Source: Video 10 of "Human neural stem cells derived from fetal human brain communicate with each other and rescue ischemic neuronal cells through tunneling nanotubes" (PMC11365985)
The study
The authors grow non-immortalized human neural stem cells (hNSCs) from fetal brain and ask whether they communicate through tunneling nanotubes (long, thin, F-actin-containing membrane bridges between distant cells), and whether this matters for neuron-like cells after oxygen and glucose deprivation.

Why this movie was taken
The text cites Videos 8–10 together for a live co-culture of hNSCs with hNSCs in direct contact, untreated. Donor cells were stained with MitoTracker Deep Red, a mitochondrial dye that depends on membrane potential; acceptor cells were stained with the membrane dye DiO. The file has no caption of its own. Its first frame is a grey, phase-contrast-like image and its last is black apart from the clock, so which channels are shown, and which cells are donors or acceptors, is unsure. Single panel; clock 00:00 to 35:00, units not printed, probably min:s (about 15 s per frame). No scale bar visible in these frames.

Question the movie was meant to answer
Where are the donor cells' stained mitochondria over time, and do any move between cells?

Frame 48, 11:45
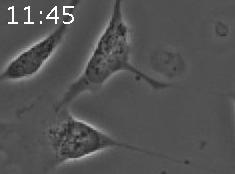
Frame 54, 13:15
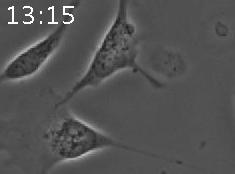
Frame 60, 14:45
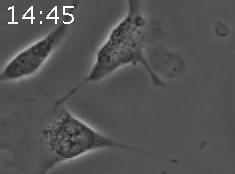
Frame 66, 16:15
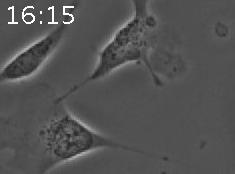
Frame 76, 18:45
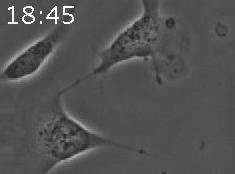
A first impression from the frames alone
A broad arm is drawn into a thin intercellular tether that then appears to pull on the neighbour. The frames show the central cell's arm narrowing to a thread by 14:00 while its tip stays almost fixed. By about 17:30 the lower cell's margin forms a smooth peak at that tip, and the junction then shifts with the departing cell. Cell dislodgement is a known route to nanotubes. The less ordinary feature is the order: the thread thins first, and the partner's margin engages and deforms around its end afterwards. I infer that a retraction fibre could become an intercellular bridge late, after it has formed. The frames do not show whether the membranes are continuous.

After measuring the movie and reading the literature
Bridge was attached throughout; no late tug seen
In one pair of separating neural stem cells, an arm is drawn out into a thin straight thread, but colour movies of the same cells show it already met its neighbour in the first frame, and its end is not simply dragged along by the departing cell.

What cannot be tested comes first: no movie here reports force or membrane continuity, and everything below is one event in one cell pair.

Two human neural stem cells move apart. From phase contrast alone, the first reader saw the upper cell's arm thin to a thread with a fixed tip, then saw the lower cell's edge rise to meet that tip and be pulled by the departing cell. The idea was a retraction fibre that becomes a bridge after it has formed.

The thinning is real. Apparent width fell from about 13 px at frames 41-47 to about 5 px at 61-68, and the thread became straight. The arm had also been thin at the start and had broadened in between.

The order is not supported. Videos 8 and 9 show the same cells in colour on the same clock: the lower cell is the red donor, the upper the green acceptor. I tested contact frame by frame by asking how bright a continuous path joins donor and arm foot, against the same frame with an artificial gap. The path passed in 76 of 76 frames, 53 of them before the finding begins; 4-px gaps were detected throughout and 2-px gaps lowered the signal well below the real values. The weakest stretch is frames 25-30. The donor margin's slope beside the foot was 59.7 degrees at frames 31-40 and 58.7 after thinning, so the peak came first. I infer that the thin lamella lacks phase contrast. Overlap without adhesion would look the same.

Simple towing is not supported. From frame 54 to 76 the acceptor moved about 26 px right and the thread-margin corner about 7 px left. The thread's end stayed within a few pixels in x and climbed about 32 px by the end, more than the acceptor's 14 px. Against this, junction and acceptor both rose, and a light tension remains possible. The donor lamella was spreading upward at the time; which one leads is untested.

In the one independent field (Videos 5-7) threads also end on peaked margins, with no thread-first case by eye: 0 of 1.

The paper prints this bridge in Fig. 5A, marked from 00:00; the passages found do not discuss its formation, nor does Supplementary Fig. 1, which shows fixed cells. Bridges left as touching cells part are a recognised route, dislodgement, whose step order is called not well established, and shape alone does not identify a nanotube. The distinctive claim fails; what remains is an ordinary case.

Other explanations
1. Late conversion of a retraction fibre into a bridge. For: in phase, margin and thread become one smooth line only at about frames 69-76. Against: no gap in 53 of 53 earlier frames, peak already there by frames 31-40. Left open: touching but not yet adherent membranes. About 5%.
2. A bridge present all along that pulls the donor margin. For: straight thread, sharp corner, end rising, and a few px of x shift toward the acceptor in one median. Against: the corner moves left while the acceptor moves right, and the end climbs about 32 px while the acceptor rises about 14 px. Untested: load. About 20% as a contributor.
3. The donor lamella crawls along the thread and carries its end up. For: lamella edge rises before and during the shift. Which one leads was not tested. Compatible with the best explanation.
4. Drift, focus or splicing: debris under 1 px to frame 108. Under 2%.
5. An open-ended nanotube: cannot be tested here.

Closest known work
Nearest: PMC13237313 (opened, passages), review naming two routes, protrusion and dislodgement (touching cells migrate apart leaving bridges; cites SH-SY5Y cells and zebrafish gastrula) and saying the order of steps in dislodgement is not well established. Same: contact, then separation into a thread. Differs: a review, other cells. Left as new: only that this one hNSC event shows it in time, with the thread end climbing the donor's margin.
PMC11365985 (source; opened, passages and figures): same bridge shown from 00:00; formation order not discussed.
PMC13105407 (opened, passages): shape alone does not separate nanotubes from filopodia or retraction fibres; nanotubes look straight and tensed.
PMC4398973 (opened, passages): fly blood cells couple lamellae by an adhesion and build tension before separating, tested by laser cutting. Differs: lamella overlap, actin flow measured, no long thread.
PMC10598779 (opened by keyword, no matching passage): glioblastoma nanotubes.
PMC5988567 (search abstract only): neural crest contact inhibition with tension at cell contacts.

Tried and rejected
Automatic corner finding on single frames was confused by faint glow; an unseeded version jumped to the lamella's other side; one script failed. Only the seeded version is used; its overlay sits on the visible corner. The first thread-versus-empty brightness comparison was dropped because it takes maxima over angle and its early empty windows hit the soma; it was replaced by the gap control in a check. In a check the whole thread falls to 9 counts at its dimmest at frames 69-76 and 3 later, near noise, so continuity along the whole thread is not claimed, only at the foot. Foot and arm points in a check were hand-placed from viewed frames. No physical units: pixel size not measured.

